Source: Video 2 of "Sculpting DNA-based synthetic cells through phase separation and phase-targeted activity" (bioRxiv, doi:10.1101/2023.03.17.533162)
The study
The authors build cell-sized condensates from C-stars, four-armed DNA junctions with cholesterol at the arm ends, and test whether chosen components can be given separate functions. There are no living cells; everything is synthetic DNA in aqueous solution.

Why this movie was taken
It tests an invader DNA strand on binary condensates made by annealing two C-star types together. A1 (35 base-pair arms) is labelled with Cy5 and is not designed to respond. B3 (50 base-pair arms) is labelled with fluorescein and carries a toehold where the invader can bind and displace the strand linking the star to its cholesterol. The text mentions no lipid coating for this sample. Panels, left to right: fluorescein/B3 (green), Cy5/A1 (blue), bright-field; the colours are matched to the labels from the paper's figures. The printed clock runs from 0 to 600 s over 61 frames, about 10 s apart. It is not stated whether 0 s is the moment of invader addition. Scale bar 20 µm.

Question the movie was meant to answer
How do the two DNA components and the overall shape of the condensates behave over time with the invader strand, and does the behaviour differ between components?

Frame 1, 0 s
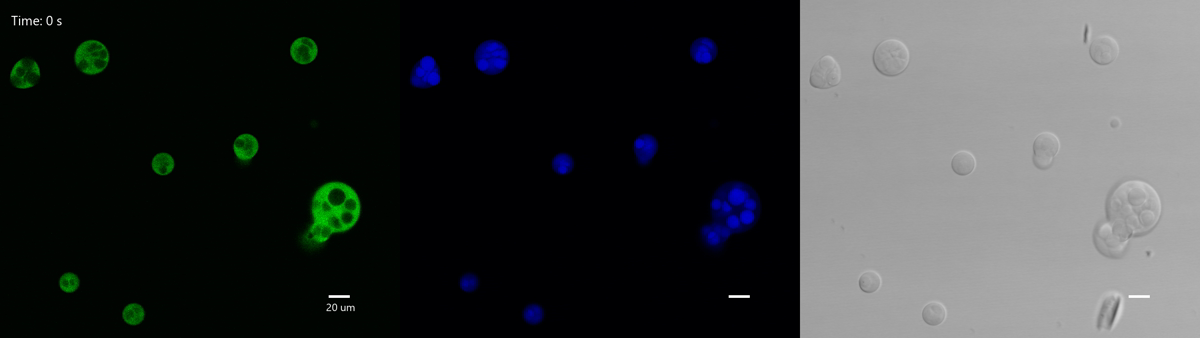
These condensates are held together by cholesterol: the cholesterol-tipped arms of the four-armed DNA stars cluster into hydrophobic nodes, linking many stars into a porous network. A1 and B3 share this chemistry but differ in arm length, and they have demixed within each condensate, probably because stars of matching size pack better together. Only B3 carries the toehold. An invader that binds there should displace the strand joining star to cholesterol, leaving the B3 DNA with nothing to hold it in the network. The experiment therefore asks whether B3 can be dismantled while A1 stays condensed.

At 0 s both phases are intact. In the largest condensate, nearly 50 µm across, fluorescein-B3 forms a continuous matrix around rounded, B3-poor domains that match the brightest Cy5-A1 spots. Demixing is incomplete: the B3 matrix also carries Cy5, at roughly 30% of the level in the A1 domains, so some A1 stars are woven into the network the invader will attack. The smooth domains suggest that the phases could flow and minimise interfacial area while forming. A smaller lobe joins this condensate, possibly an incomplete coalescence. Proportions vary: in the condensates farthest from the large one, A1 fills much of the interior and B3 is reduced to partitions and a rim. The solution is nearly dark in fluorescein, so little B3 has been released, although invader may already be present.

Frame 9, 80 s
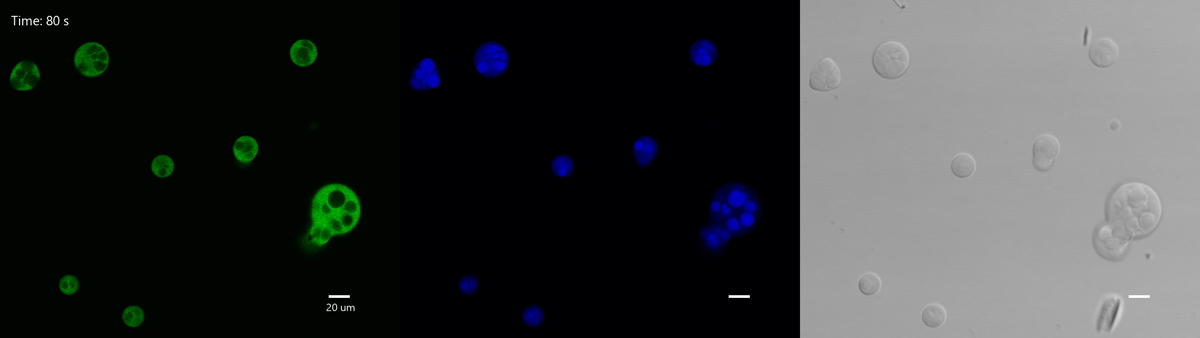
B3 is probably already starting to leave two small condensates, while the rest of the system looks intact at 80 s. In the pair lying near each other across the field from the large one, on its lobe side, fluorescein-B3 has dropped by about 17%, against only 4-7% in every other condensate, and their Cy5-A1 has not fallen at all. Bleaching alone would dim all condensates under the same illumination alike, and loss of focus should have dimmed Cy5 too, so early, selective B3 loss is the better reading. Their outlines have not yet changed: each star has four cholesterol-tipped arms, so a network can probably lose some anchors before it visibly fails. The surrounding solution does not brighten measurably, as expected if so little DNA has been released.

In the large condensate, the B3 matrix keeps its sharp outer edge and still encloses the same A1 domains, with no gaps or swelling. The domains neither move appreciably relative to one another nor merge, so the intact network relaxes slowly, if at all, on this timescale. Its delay does not show that its B3 is unresponsive; invader may not yet have reached it in sufficient quantity, or displacement may still be silent there.

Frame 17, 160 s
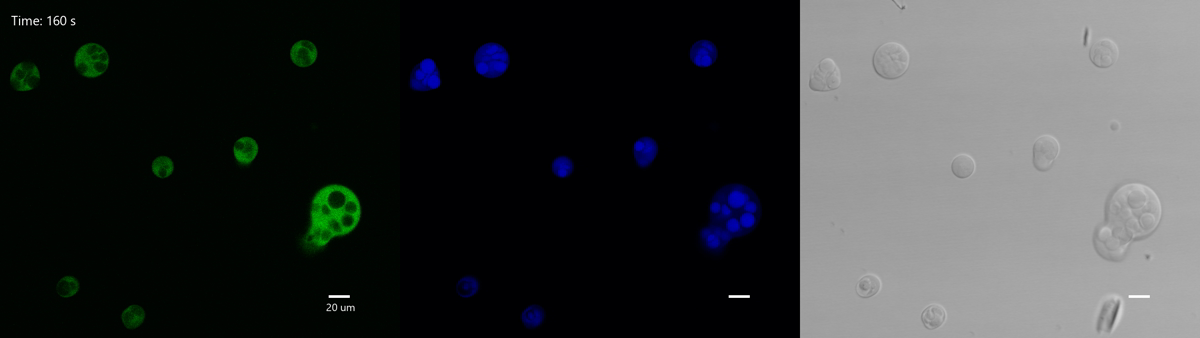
B3 is now giving way visibly, first in the two small condensates that had already begun to dim. By 160 s their fluorescein-B3 is down by about 40-55%. Each opens a swollen pocket around a compact A1 spot: the left one blisters from about 120-130 s and its neighbour from about 150 s, enlarging their outlines by roughly 20% and 15%. Invader has probably cut enough B3 arms from their cholesterol for the network to loosen, swell and lose DNA.

Cy5-A1 reorganises rather than dissolving. It is diluted inside the blisters, persists in the compact spot and marks a thin skin at the blister's edge. This probably comes from A1 stars that had been mixed into the B3 phase, which stay cholesterol-linked as B3 fails around them.

Elsewhere, fluorescein has fallen by about 15-30% in the other small condensates with shapes and A1 domains retained, and by less than 10% in the largest. Such unevenness makes uniform bleaching a poor sole explanation, and a small central condensate that remains smooth shows that size alone does not set the timing. Released B3 is just becoming detectable: the solution next to the condensates is slightly brighter in fluorescein than at the start, even though the condensates themselves are dimmer.

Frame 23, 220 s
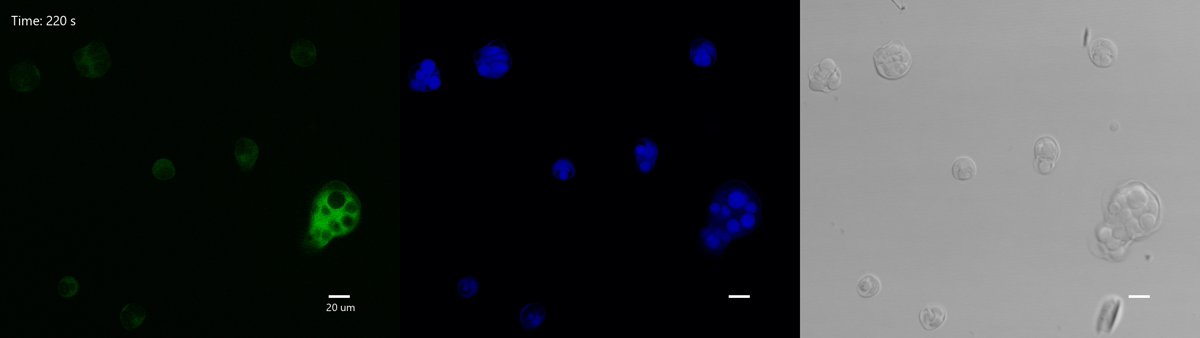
B3 is now being stripped from all the smaller condensates while A1 stays condensed. Fluorescein falls steeply in the upper-right condensate and the one at the upper-left edge by about 180 s, then in the larger upper-left one, the central and the off-centre one by about 190-200 s. Almost all of them swell as this happens, their outlines enlarging by about 15-40% (only about 4% in the central one), through blisters edged by a thin Cy5-positive skin. Inside, Cy5-A1 persists as rounded domains that stand out more clearly. The scattered order argues against a single invader front sweeping across the field.

Released B3 now appears in the surroundings. The solution's fluorescein rises, first next to the condensates and then across the field, while its Cy5 stays flat. The lost B3 has therefore left as free DNA, which bleaching or quenching would not produce, and no A1 release is detected.

The largest condensate starts to yield at about 200 s, from its surface. A dim B3 shell bulges outward by about 5 µm while the inner matrix stays bright. Invader is probably consumed as it diffuses inward, so the outer network loses crosslinks and swells first. A thin rim bounding the bulge carries Cy5 as well as faint fluorescein, so it is probably a residual network of A1 stars that had been mixed into the B3 phase.

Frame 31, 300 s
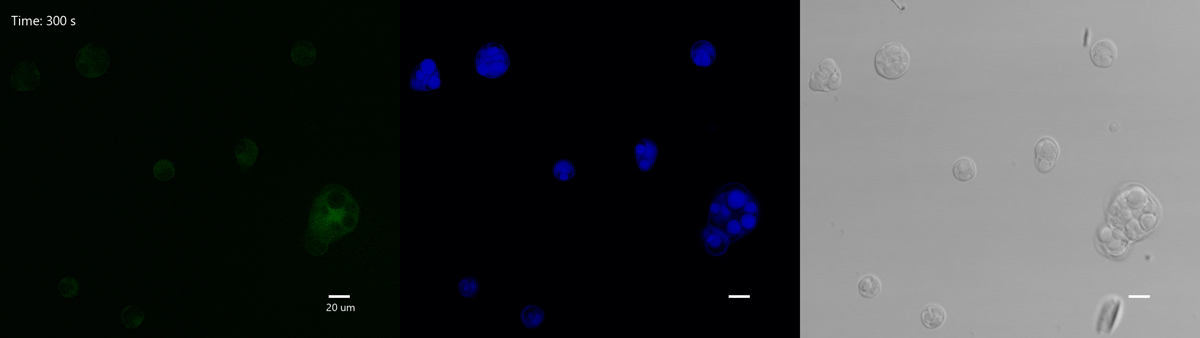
The invader now strips B3 from the core of the largest condensate. The attached lobe dims by about 250 s, the fluorescein-bright matrix shrinks toward the junctions between the central A1 domains, and by 300 s only a weak star-shaped remnant is left. The solution brightens most around this condensate, forming a halo that reaches its highest level so far at 300 s, so the vanishing matrix is being released as free B3 rather than bleached. The roughly 100 s inward progress is far slower than free diffusion of a short strand over this distance, supporting an invader front that is consumed as it reacts.

A1 stays condensed: its Cy5 domains remain bright and rounded, and solution Cy5 does not rise. The A1 that had been mixed into the B3 phase seems to condense where it is. In the larger upper-left condensate Cy5 brightens between neighbouring domains, two of which draw about 1-2 µm closer, while in the large one the B3-bearing centre grows poorer in Cy5 and bright-field turns granular around the domains.

A thin Cy5-positive skin encloses both the body and the lobe, whose pouch has filled out and rounded. The body's swelling peaked at about 240 s, and by 300 s its skin is already drawing back, probably because freed B3 has escaped and no longer swells the shell.

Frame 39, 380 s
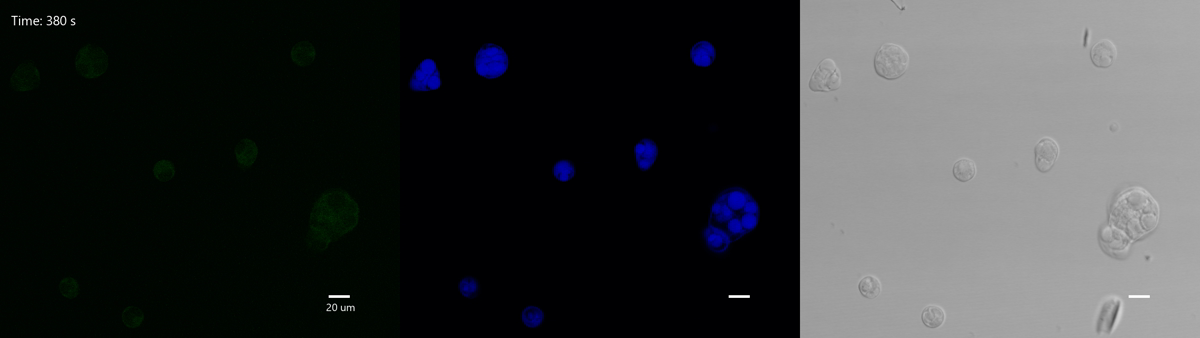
The invader finishes clearing the core of the largest condensate. The last fluorescein-B3 remnant between the A1 domains fades sharply by 310 s and is gone as a distinct feature by about 330-340 s; after that only a weak signal remains. Free B3 in the solution levels off over the same period and then starts to fall, as expected if release has nearly stopped and the freed DNA is dispersing. The residue may be stars still anchored or DNA trapped in the envelope.

With its B3 scaffold gone, the large condensate deflates. Its Cy5-positive envelope draws in by about 4 µm at the end away from the lobe, its outlined area falls by about 11% over these 80 s, and a sharper notch separates lobe from body in bright-field. It is now slightly smaller in this plane than before the reaction, so the earlier swelling was fully reversed. Loosened, highly charged B3 probably drew in water and ions before escaping, and the A1 skin then contracted over the space it left.

The A1 domains crowd by 1-2 µm into a nearly closed ring around a Cy5-poor centre but keep distinct boundaries, so they come together without visibly fusing. Their sustained Cy5 signal supports a response selective for B3.

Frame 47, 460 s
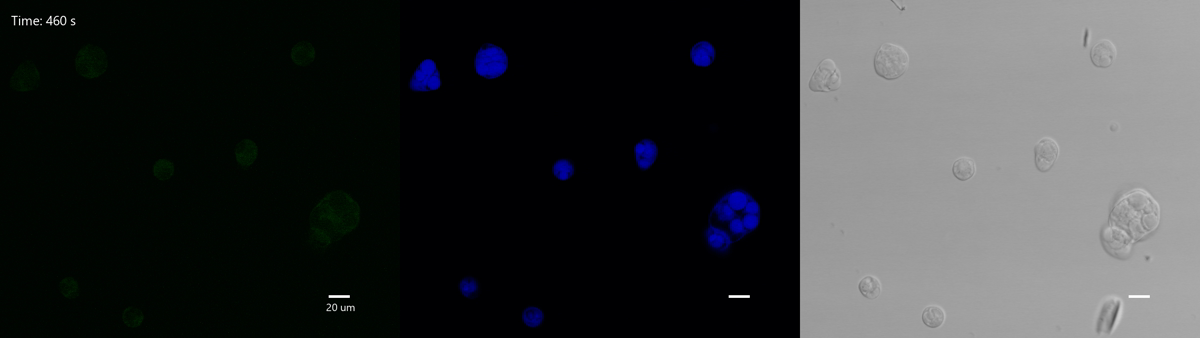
The rapid loss of B3 is over, but the emptied condensates are still tightening. The large condensate's outlined area falls by about another 4%, and the gap between the lobe's pouch and its A1 content narrows as the Cy5-positive skin settles onto the A1 domains. The A1 network left in that skin probably keeps contracting while the last loosened B3 drains away.

Residual fluorescein-B3 in the large condensate drifts down only slightly and stays almost level in the smaller ones, with no further front crossing the largest. Fluorescein in the solution is falling, so freed B3 is now dispersing faster than it is supplied. This fits exhaustion of accessible B3, although a shortage of invader could also halt the reaction.

The A1 domains keep their roundness and Cy5 signal; those of the large condensate hold their ring around a Cy5-poor centre. Their contacts persist without visible fusion, suggesting that exchange of cholesterol-mediated links is too slow for neighbouring networks to merge over this interval. The skin probably tethers the domains to one another.

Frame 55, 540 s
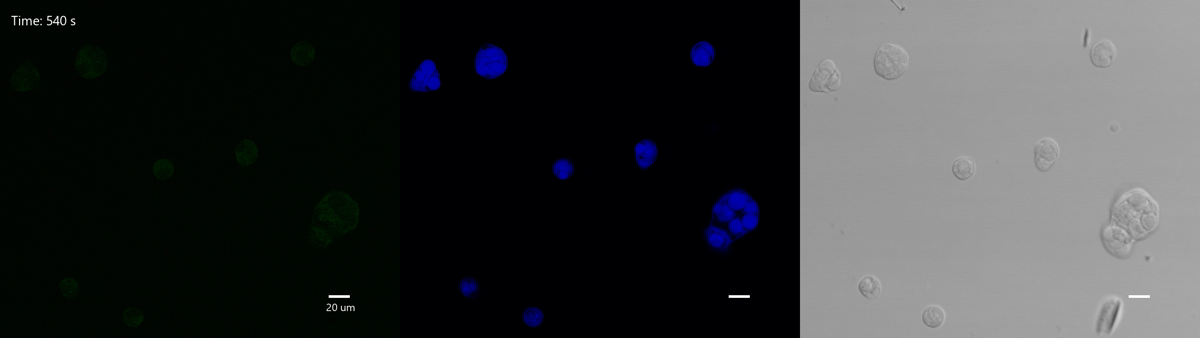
The condensates are settling into an A1-dominated architecture that holds without its B3 matrix. The large condensate's outline tightens by a final 3% or so and stops changing at about 520 s, leaving the Cy5-positive skin lying close over most of the A1 domains and bridging the remaining gap between body and lobe. The A1 domains stay bright in Cy5, rounded and separate. About 200 s after the last B3 core cleared, this shows that A1's own cholesterol-mediated links are enough to keep it condensed, and that any invader still present does not noticeably attack it.

Residual fluorescein-B3 in the condensates is weak and reaches a plateau, while the solution's fluorescein keeps falling. Bleaching under continued imaging should have eroded the residue as well, so the plateau further supports release as the main cause of the earlier loss, and suggests that the solution dims mainly because freed B3 spreads away. The remainder is probably B3 that is inaccessible or trapped, though a few stars might still be leaving too slowly to detect.

The domains shift only slightly within their ring; the contracted skin probably keeps them from dispersing.

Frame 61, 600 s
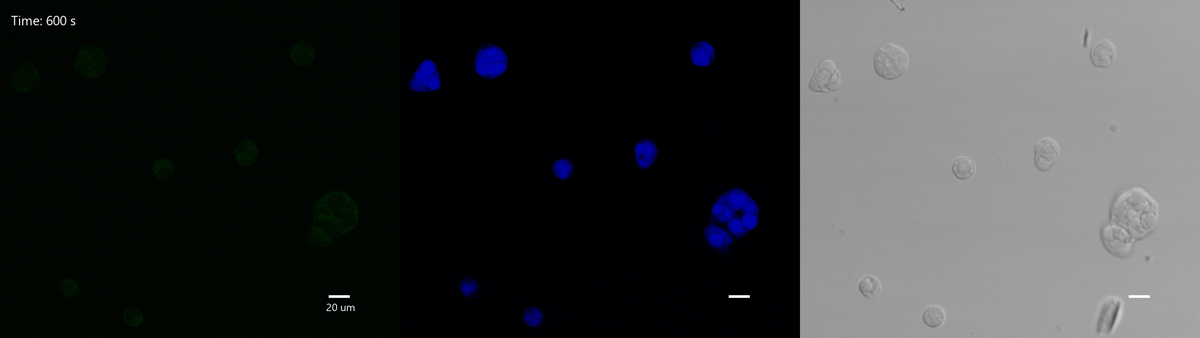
The condensates end the movie in the same A1-dominated state: from 540 to 600 s their outlines hold, residual fluorescein-B3 stays faint, and the Cy5-A1 domains keep their roundness and separation under the thin Cy5 skin. Only the solution still changes, its fluorescein falling back toward the starting level as freed B3 disperses.

Over the whole recording, then, the two components behave differently. B3 starts to fall in the two earliest condensates by about 80 s and is lost mainly between about 120 and 340 s, edge-first in the largest, passing into the solution as a transient halo. A1 stays condensed for all 600 s, with no detectable Cy5 release. This fits toehold displacement cutting B3 from its cholesterol, with A1 spared because its links offer the invader no binding site. The condensates swell briefly and then contract rather than disperse; the largest ends about 13% smaller in outlined area than it began, as A1 domains packed inside a residual skin. That skin contains A1, which was mixed into the B3 phase from the start. Cholesterol-bearing strands left behind by displacement may contribute to it, but they carry no identified label here.

The movie shows no invader-free control, so it supports this mechanism without proving it.

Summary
Cholesterol-tipped DNA stars form these condensates by clustering into hydrophobic nodes. A1 and B3 demix within each one, though some A1 stays mixed into the B3 phase, and only B3 has a toehold where invader can displace the strand joining star to cholesterol. B3 fails unevenly: two small condensates are already about 17% dimmer by 80 s and blister by 130-150 s, and the other small ones lose most B3 at about 180-220 s. Almost all swell as this happens. The largest yields from its surface from about 200 s. Its outer B3 swells by about 5 µm while the core stays bright, then the core shrinks to a star-shaped remnant at 300 s and disappears by about 340 s. This suggests that invader is consumed as it moves inward. The lost B3 appears in solution as a fluorescein halo that peaks around the large condensate near 300 s and then disperses. A1 domains remain condensed and rounded, crowding together as B3 leaves, inside a thin skin that contains Cy5-A1. The large condensate's swelling peaks at about 240 s, is fully reversed by 380 s, and contraction continues slowly to about 520 s, so A1's own links probably hold the final structure together.

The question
The components clearly behave differently. Fluorescein-B3 falls to a weak residue, mainly between about 120 and 340 s, and passes into the solution, while Cy5-A1 stays condensed to 600 s with no detectable release. The condensates do not disperse: the largest swells at its edge, then contracts to about 13% less outlined area than at the start, ending as A1 domains inside a thin skin. The 0, 160, 300 and 460 s frames show the sequence, and 600 s shows that it lasts. The movie answers the descriptive question clearly, but the mechanism only partly. Edge-first loss, swelling and the fluorescein halo argue against bleaching alone, yet there is no invader-free control, and the addition time is unknown, so the delay cannot be interpreted.

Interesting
1. A thin skin survives B3 loss and carries Cy5, visible on the first blisters at 130-160 s and around the largest condensate from about 220 s. It probably comes from A1 mixed into the B3 phase, where Cy5 starts at roughly 30% of the A1-domain level, perhaps with leftover cholesterol strands. I am confident it exists and contains A1, but unsure what else it holds or why A1 gathers at the surface. Labelling the cholesterol strand and bleaching the skin to measure recovery would test this.

2. The condensates swell before they contract, the largest at about 200-380 s and almost all the small ones earlier. Partly cut, highly charged B3 may take up water before escaping. I am confident of the swelling, because it recurs in most condensates, but not of its cause. Z-stacks at several salt and invader concentrations would test it; the front's speed should also rise with invader concentration.

3. A1 domains touch for over 200 s without visibly fusing, although their roundness suggests they flowed while forming. Cholesterol links may exchange too slowly at this temperature, or residual B3 may coat the domains. I am confident of the observation, but not the cause. Gentle warming, and photobleaching of a single domain, would help separate these.

